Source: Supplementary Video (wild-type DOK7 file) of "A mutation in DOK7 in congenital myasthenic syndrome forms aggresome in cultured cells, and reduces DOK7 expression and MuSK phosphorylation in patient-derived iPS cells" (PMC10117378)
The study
The authors examine DOK7 mutations found in a patient with congenital myasthenic syndrome, a disease of the neuromuscular junction. DOK7 is a muscle protein that enhances phosphorylation of the receptor kinase MuSK. They express wild-type DOK7 or the p.G64R mutant in cultured cells and compare the amount, location and detergent solubility of the protein.

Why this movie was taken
It is the wild-type half of a live detergent test; the other file shows p.G64R. C2C12 mouse myoblasts were transfected with wild-type DOK7 fused to EGFP (green, reports where the DOK7 fusion protein is). PLC lysis buffer, which the authors use to extract detergent-soluble proteins, is added to the cells. Single panel, green channel only, with no printed labels, clock or scale bar. The moment of buffer addition, the frame interval, total duration and scale are not stated in the text available.

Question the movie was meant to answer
What happens to the green DOK7 signal in these cells when lysis buffer is added, and does it differ between parts of the cell?

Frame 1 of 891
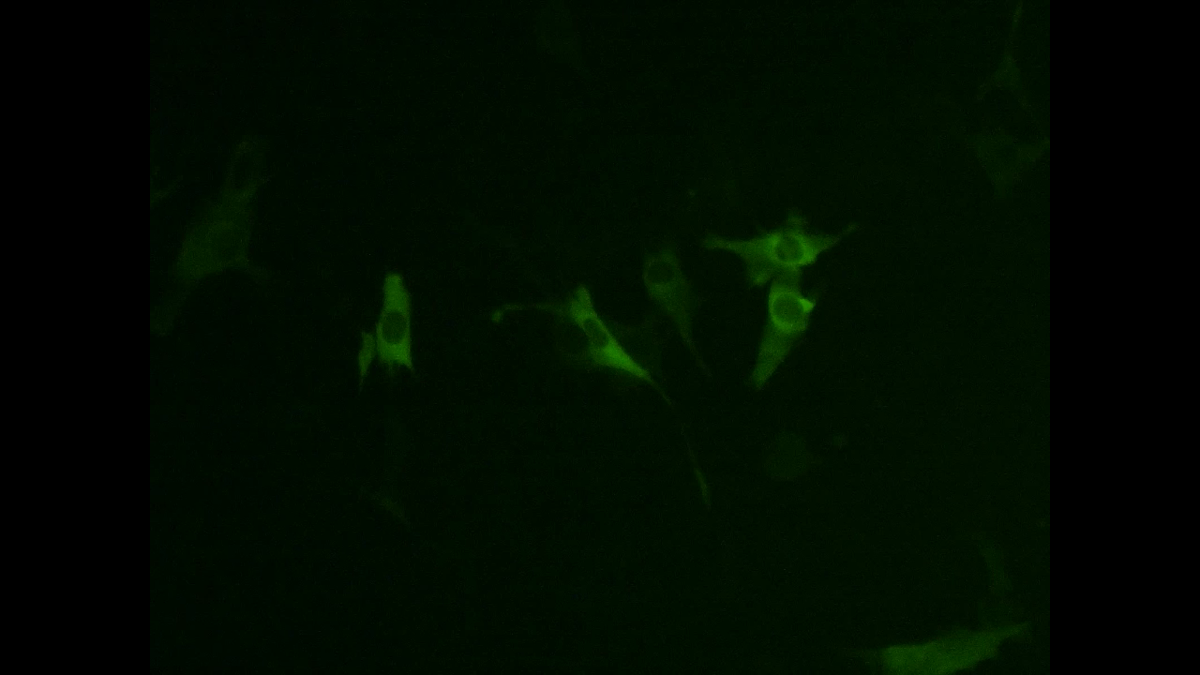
These mouse myoblasts carry wild-type DOK7-EGFP, so the signal reports where the adaptor sits. In muscle, DOK7 works beneath the postsynaptic membrane: its PH domain binds membrane phosphoinositides and supports dimerisation, while its PTB domain docks on MuSK and promotes the kinase's activation, which drives acetylcholine receptor clustering. G64R falls within the PH domain.

The lysis buffer will test how firmly DOK7 is held. Detergent dissolves the plasma membrane, so freely diffusing or lipid-bound protein should escape, while protein tied to the cytoskeleton, nuclear structures or aggregates should stay behind.

At this point the cells look intact. Mononucleated, spindle-shaped or branched myoblasts hold DOK7 throughout the cytoplasm and into thin processes, with sharp borders and little signal in the medium. The nuclei are dimmer ovals, so DOK7 is largely kept out; the fusion, about 80 kDa, is probably too large to diffuse in readily, and DOK7 is known to carry a nuclear export signal. Some of the faint nuclear signal may come from cytoplasm above and below. The brighter perinuclear zone may simply be where the cell is thickest, and no distinct membrane rim stands out. Brightness differs between neighbours, as expected from uneven plasmid uptake.

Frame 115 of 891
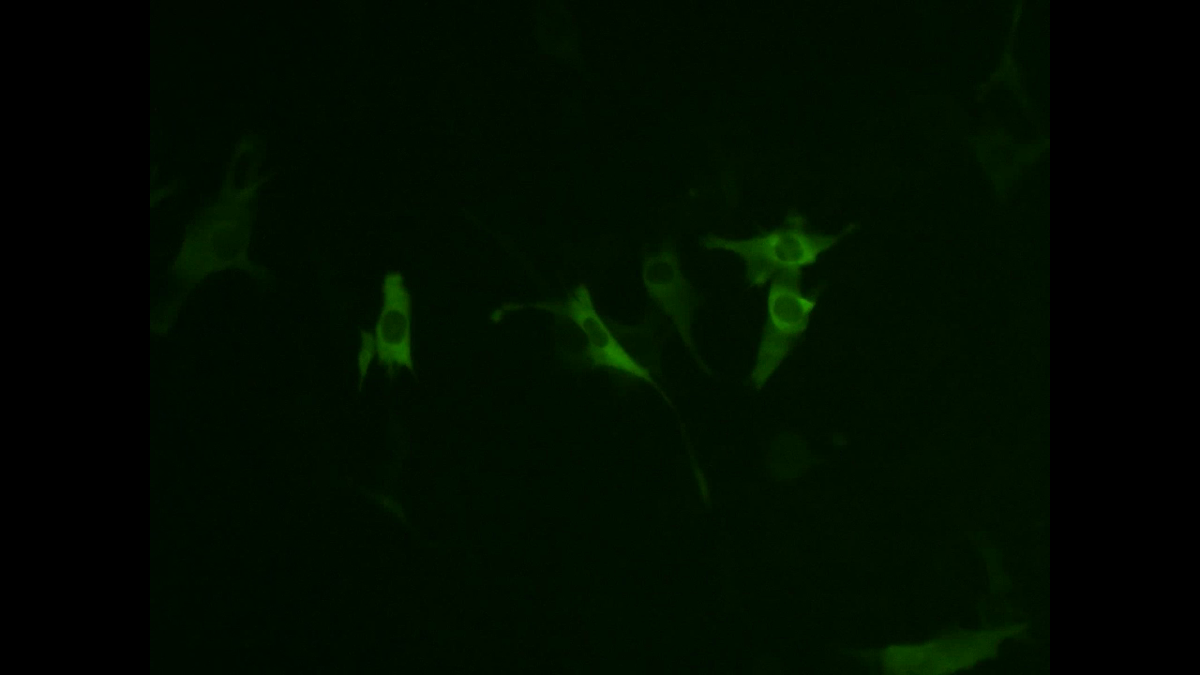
The myoblasts still hold their DOK7: every cell keeps its outline, its cytoplasmic signal and its dimmer nucleus, and even the thinnest processes remain filled. Thin processes have little volume for their surface and should empty early once the membrane is permeabilised, so their steady signal argues that the plasma membranes are still sealed and that detergent has either not been added or not yet taken effect at these cells. The nuclear envelope likewise still separates a DOK7-poor nucleus from the cytoplasm.

This stretch therefore serves as a baseline. DOK7-EGFP shows no clear loss under illumination, so bleaching over this interval is small, and a later steep drop would more likely reflect release of the protein. The unchanged shapes also suggest that these cells crawl or retract too slowly to register here, although without a frame interval their speed cannot be judged.

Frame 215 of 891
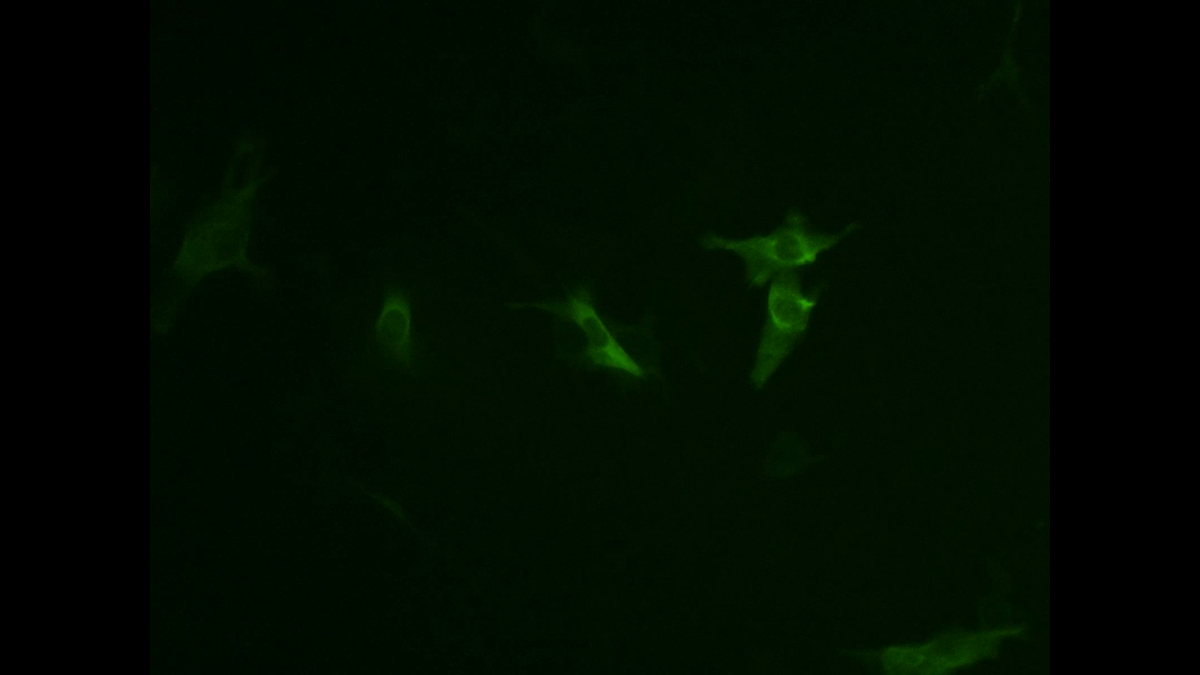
The myoblasts begin to lose DOK7 almost as soon as this stretch starts: from about frame 117 the short cell, its small neighbouring piece, the faint cell beside the branched pair and the central cell's trailing process all fade together. This shared onset after a flat baseline fits detergent reaching the cells and the soluble pool washing out. The extent is uneven. The faint cell is half empty by about frame 141 and gone by about 203, the short cell shrinks to a blurred perinuclear remnant, and the pair dims by only about 5–10%. Bleaching should affect similarly lit cells more evenly, so release, and perhaps partial detachment or lifting out of focus, fits better.

Within the central myoblast, the long trailing process and the tip of the opposite one empty while the cell body stays bright, as expected for thin compartments. The pair's processes persist, however, so geometry is not the whole explanation; local buffer exposure or retention probably matters too.

In the short cell the cytoplasm around the nucleus loses about half its signal, whereas signal over the nucleus falls only about a tenth. The nuclei do not visibly fill, but loss from cytoplasm above and below could hide a little entry. What remains looks more textured and gathers around nuclei, suggesting a DOK7 fraction held by cytoskeleton or insoluble perinuclear material.

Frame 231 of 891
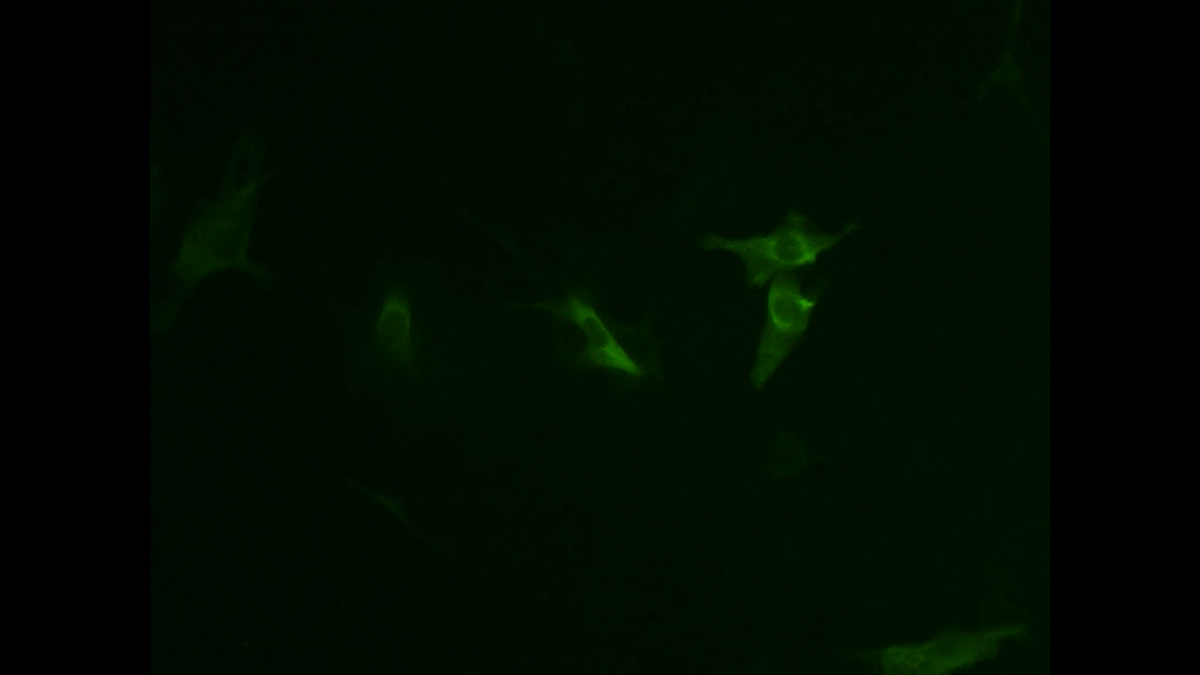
The myoblasts release little more DOK7 over this short stretch, and only the short cell clearly loses more than its neighbours: its perinuclear remnant falls by about a fifth and its nucleus stands out less. The pair, the central cell's body and the cell at the field edge all end about 5–10% dimmer. The large cell at the far side and the faint cell below the pair change too little against their weak signal to count as releasing DOK7.

All cells and the background darken together midway, to roughly two-thirds of their level, and then largely recover, which is an illumination or exposure change: DOK7 washed out of a lysed cell would not return in the same pattern. Only differences between cells are therefore safe evidence of release.

The pair keeps its processes and bright perinuclear accumulations. That persistence could mean a DOK7 fraction anchored to insoluble structures, or membranes that detergent has not yet fully opened. Their nuclei remain DOK7-poor, and these frames cannot separate the two.

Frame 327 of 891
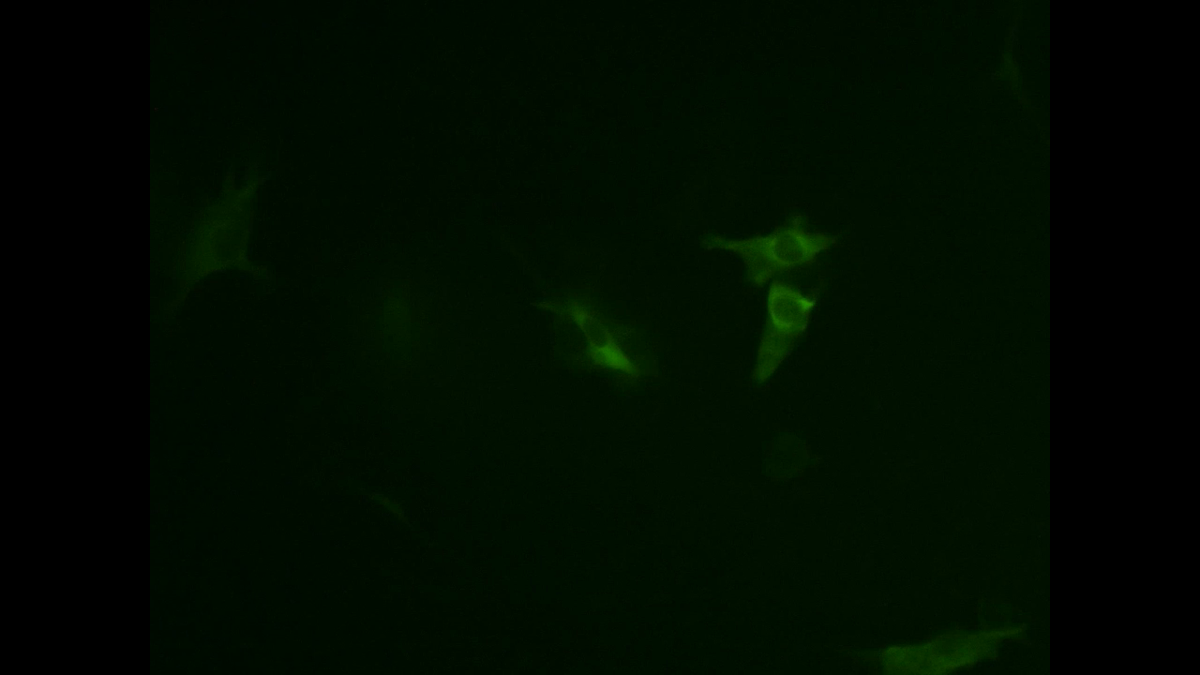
The myoblasts continue to give up DOK7 slowly and on separate schedules. The short cell loses its nuclear outline and then nearly all its perinuclear remnant, leaving a diffuse haze, so little of that DOK7 was durably held in place, unless the cell body has lifted out of focus.

The central myoblast now follows: its cytoplasm dims and its nuclear border blurs, while one end of the body stays bright. Because the pair remains sharp, this softening is local, probably from the cell loosening or swelling as detergent acts, and some signal may be spreading around it.

The pair's two cells begin to differ. The lower cell keeps its cytoplasmic DOK7 around a dark nucleus almost unchanged, while the upper cell loses a little from its body and much more from its thin process pointing away from the other cells. A gap also opens where the two cells met. That suggests weakening adhesion or a contracting cytoskeletal remnant, though emptying of the thinnest edges would look similar. The faint cell below the pair persists with no clear loss.

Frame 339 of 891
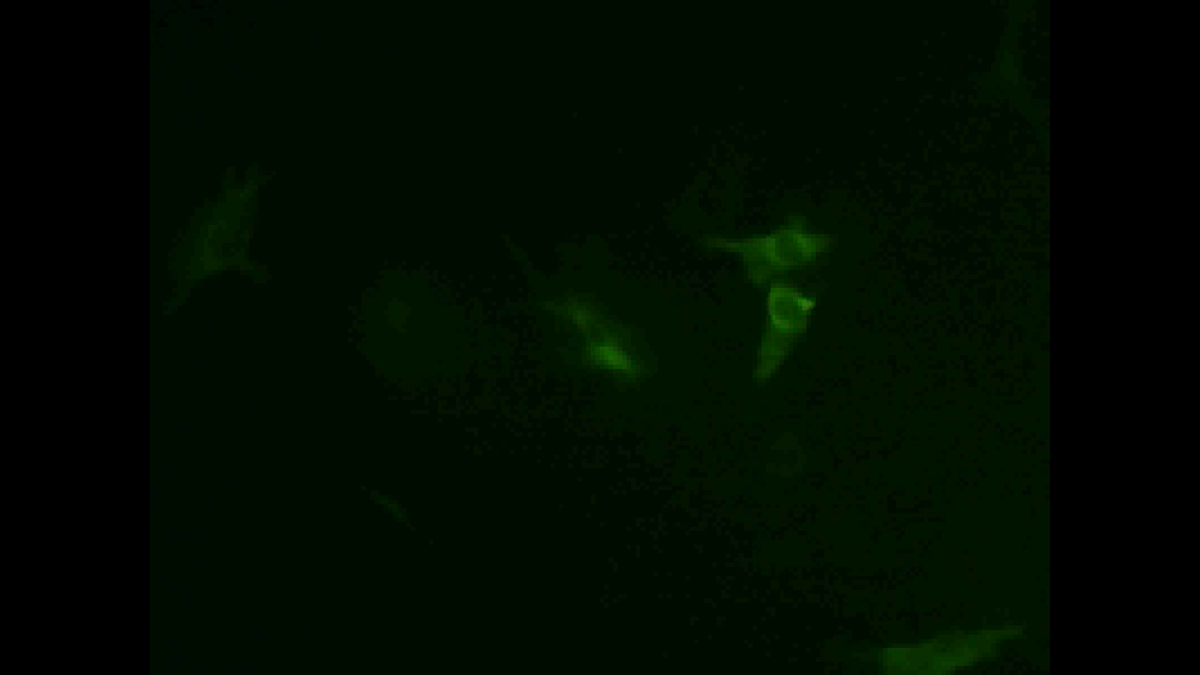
The myoblasts hold their remaining DOK7 essentially unchanged over this short stretch. Through most of it, the pair keeps its perinuclear signal, the bright spot beside the lower cell's nucleus, its DOK7-poor nuclei and the gap between the cells. The central cell keeps its bright end, and the faint cell below the pair stays just visible. The apparent dimming and loss of fine detail at the end affect cells and background together as the image turns coarse, so they are not evidence of a new release step or of nuclear breakdown.

Loss is therefore slow on this scale. A freely diffusing protein should leave a fully opened cell quickly, so the pair's DOK7 is probably either bound to detergent-resistant material or still enclosed by incompletely permeabilised membrane. The still-dark nuclei do not decide between these. The halo around the central cell is no clearer as a sign of escaping protein, since defocus could also produce it.

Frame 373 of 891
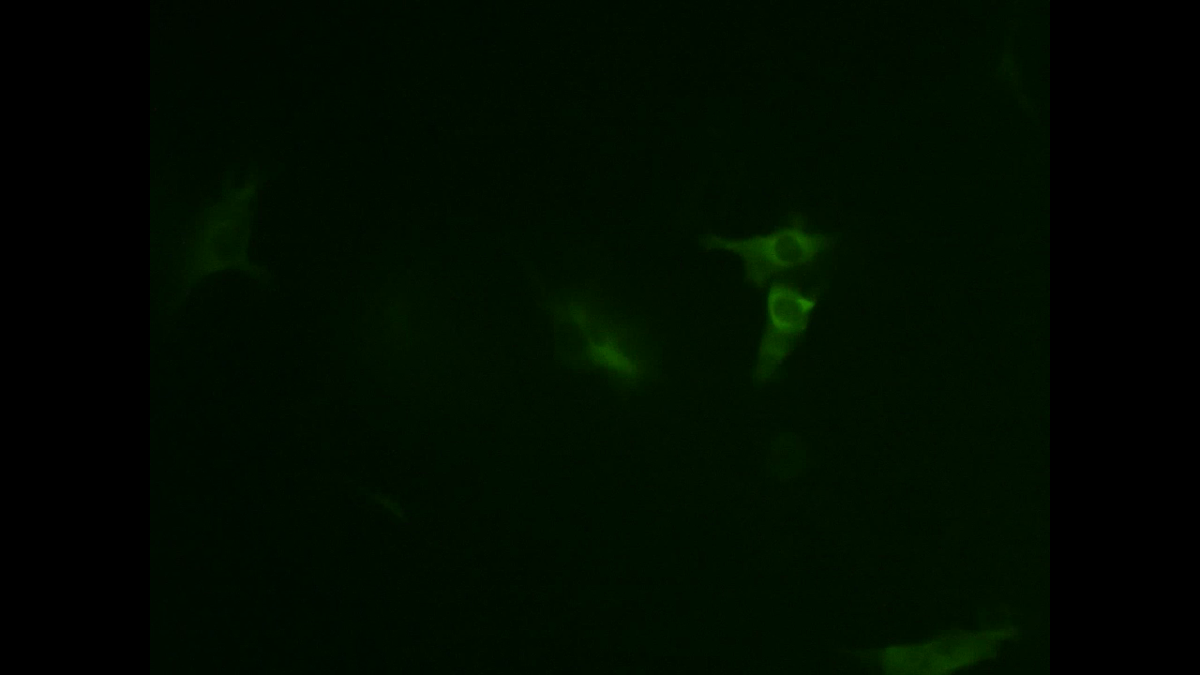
The myoblasts give up little DOK7 over this interval, and the lower cell of the pair is the most retentive. Its cytoplasm stays bright around a DOK7-poor nucleus with no clear loss, although the very tip of its tail fades. The upper cell keeps its main process filled but loses a few per cent of its signal, so the two neighbours are draining at different rates. The nuclear borders look crisp again once the coarse image clears, which confirms that the earlier loss of detail was not nuclear breakdown.

The central myoblast continues to soften. Its outline and fine processes blur into a haze around a bright streak at one end of the body, while the pair stays sharp. The cell is probably loosening or lifting as detergent acts, leaving a concentrated DOK7 remnant, but this could be a thick cell region rather than insoluble protein. The short cell's haze is now close to background.

The faint cell below the pair appears as a weak rounded patch about the size of a neighbour's nucleus. This could be DOK7 left in or over its nucleus, but the signal is too close to background to tell.

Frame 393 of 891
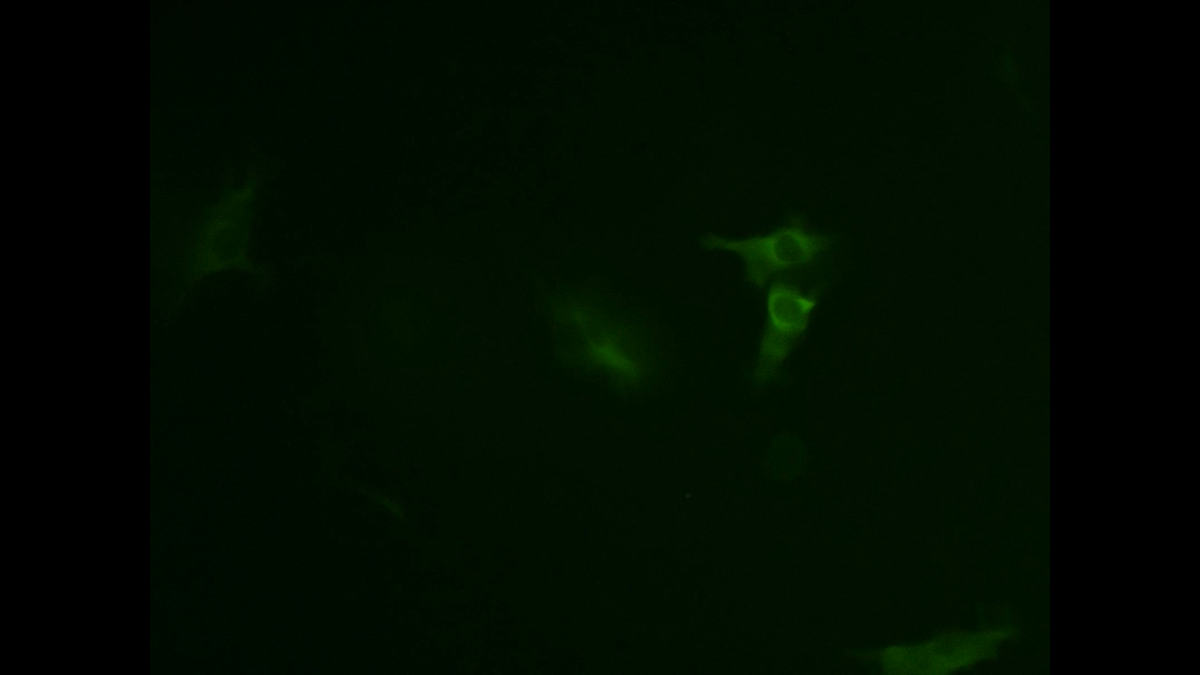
The myoblasts lose no clear amount of DOK7 over this short stretch. The pair keeps its perinuclear signal, its filled main process and the bright spot beside the lower cell's nucleus, and both nuclei remain dimmer than the cytoplasm. Slight differences in nuclear contrast and at the lower cell's tail are too small to count as protein entering the nucleus or leaving the process.

The central myoblast stays diffuse around the same bright streak. Its stable position suggests that the remnant is still attached rather than drifting away, although the blur prevents distinguishing bound DOK7 from a thick, out-of-focus part of the cell.

The weak rounded patch below the pair persists in place, so it is probably a real cell remnant, perhaps DOK7 in or over a nucleus. This plateau fits a slowly released or retained DOK7 pool, but incomplete permeabilisation remains possible.

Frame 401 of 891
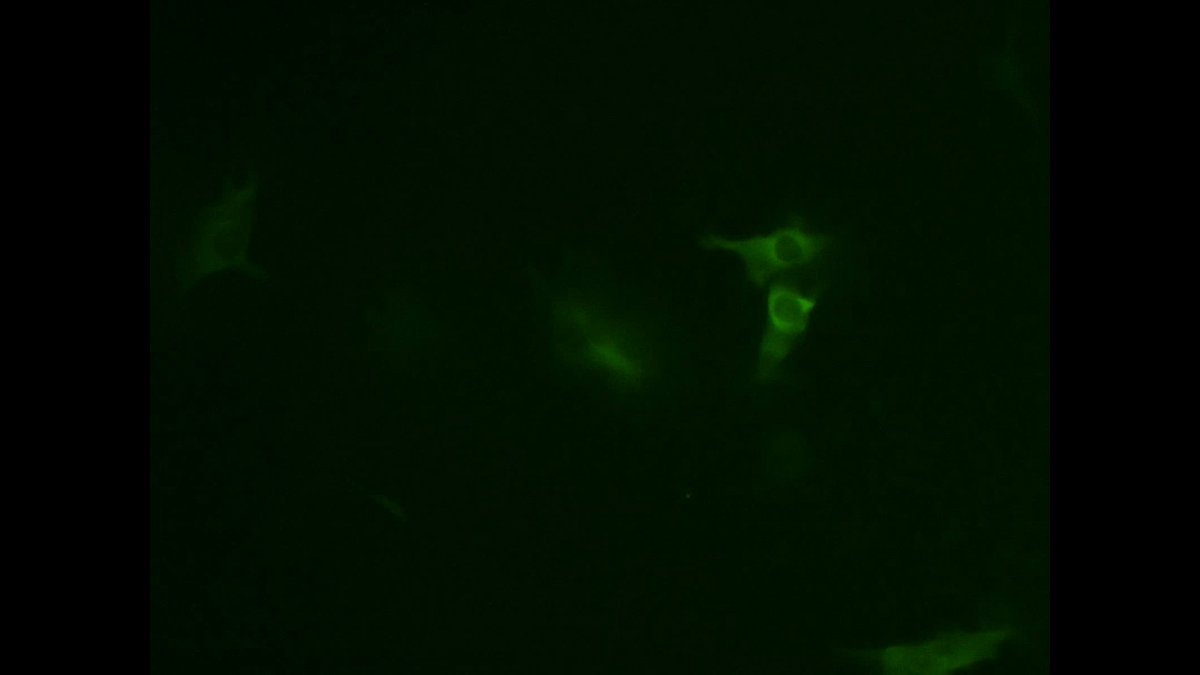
The myoblasts release no measurable DOK7 over these few frames, so the plateau continues. Every cell brightens abruptly by about a quarter and then settles back most of the way, with the medium rising too; this is an illumination or exposure change, not DOK7 gathering. The pair keeps its perinuclear signal, its filled main process, the bright corner beside the lower cell's nucleus and its DOK7-poor nuclei. The central cell's streak stays where it was within the haze. The rounded patch below the pair and the nucleus of the cell at the far edge lose some definition, but both lie so near background that image coarseness can account for it; neither shows that DOK7 has left or crossed a nuclear envelope.

The steadiness of the pair's signal matters mainly because the upper cell's thin process has not emptied. A freely mobile pool in an open cell should drain from there early, so this DOK7 is probably either tethered along the process as well as around the nucleus, or still sealed in by membrane. A later abrupt loss from the pair would favour delayed permeabilisation.

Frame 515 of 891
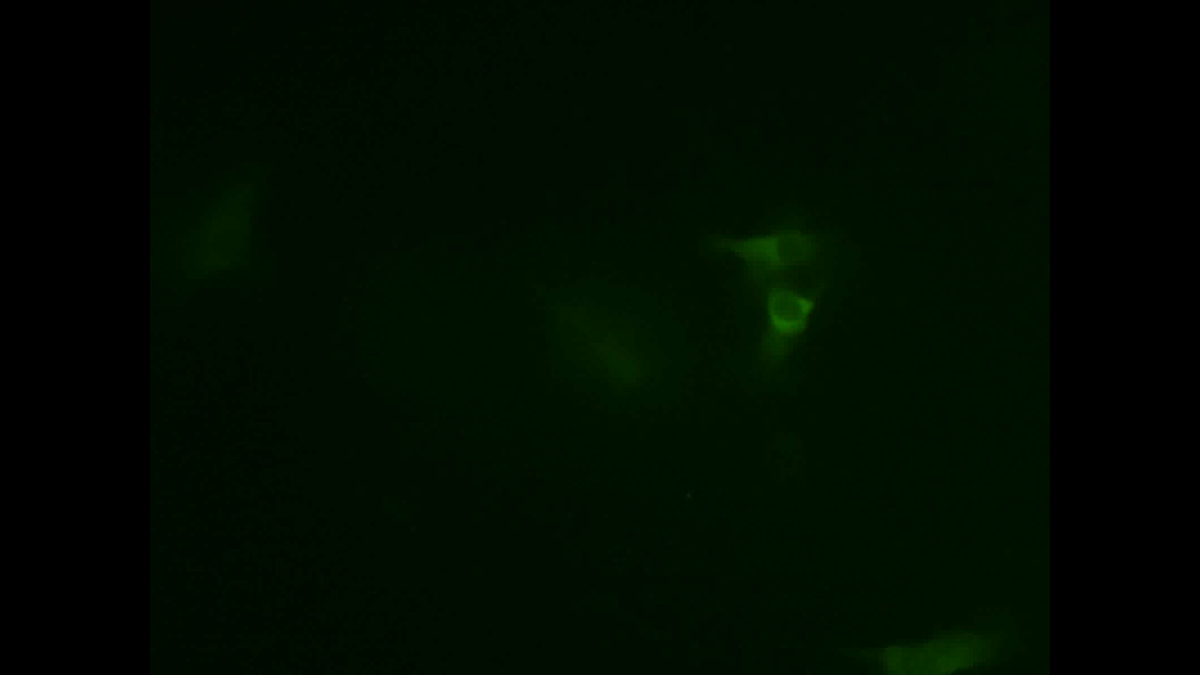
The myoblasts lose DOK7 gradually, and the lower cell of the pair, until now the most retentive, joins in. The central myoblast's bright streak fades into its haze until little concentrated signal is left, about a third of its signal going, so most of that DOK7 was not durably insoluble, unless the cell has lifted further out of focus. The far-side cell blurs at its border and nucleus but dims no more than the cell at the field edge, about 15%, so little of its change need be release.

Within the lower cell, loss depends strongly on place. The tail tip loses nearly half its signal, the bright corner and the side facing the upper cell about a third, and the cytoplasm on the tail side of the nucleus under a tenth. The upper cell loses about a third overall and much of its perinuclear rim, yet keeps signal at the base of its process. Its nucleus stands out less mainly because the surrounding cytoplasm has dimmed, though image coarseness adds to this; it does not show DOK7 entering.

The slow drain argues against a sudden membrane opening and fits gradual extraction from weak binding sites or slow leakage. Bleaching may contribute, but the uneven loss within one cell suggests it is not the only cause. A small grain that settled nearby stays sharp while the cells soften, so the softening probably belongs to the cells and is not general focus drift.

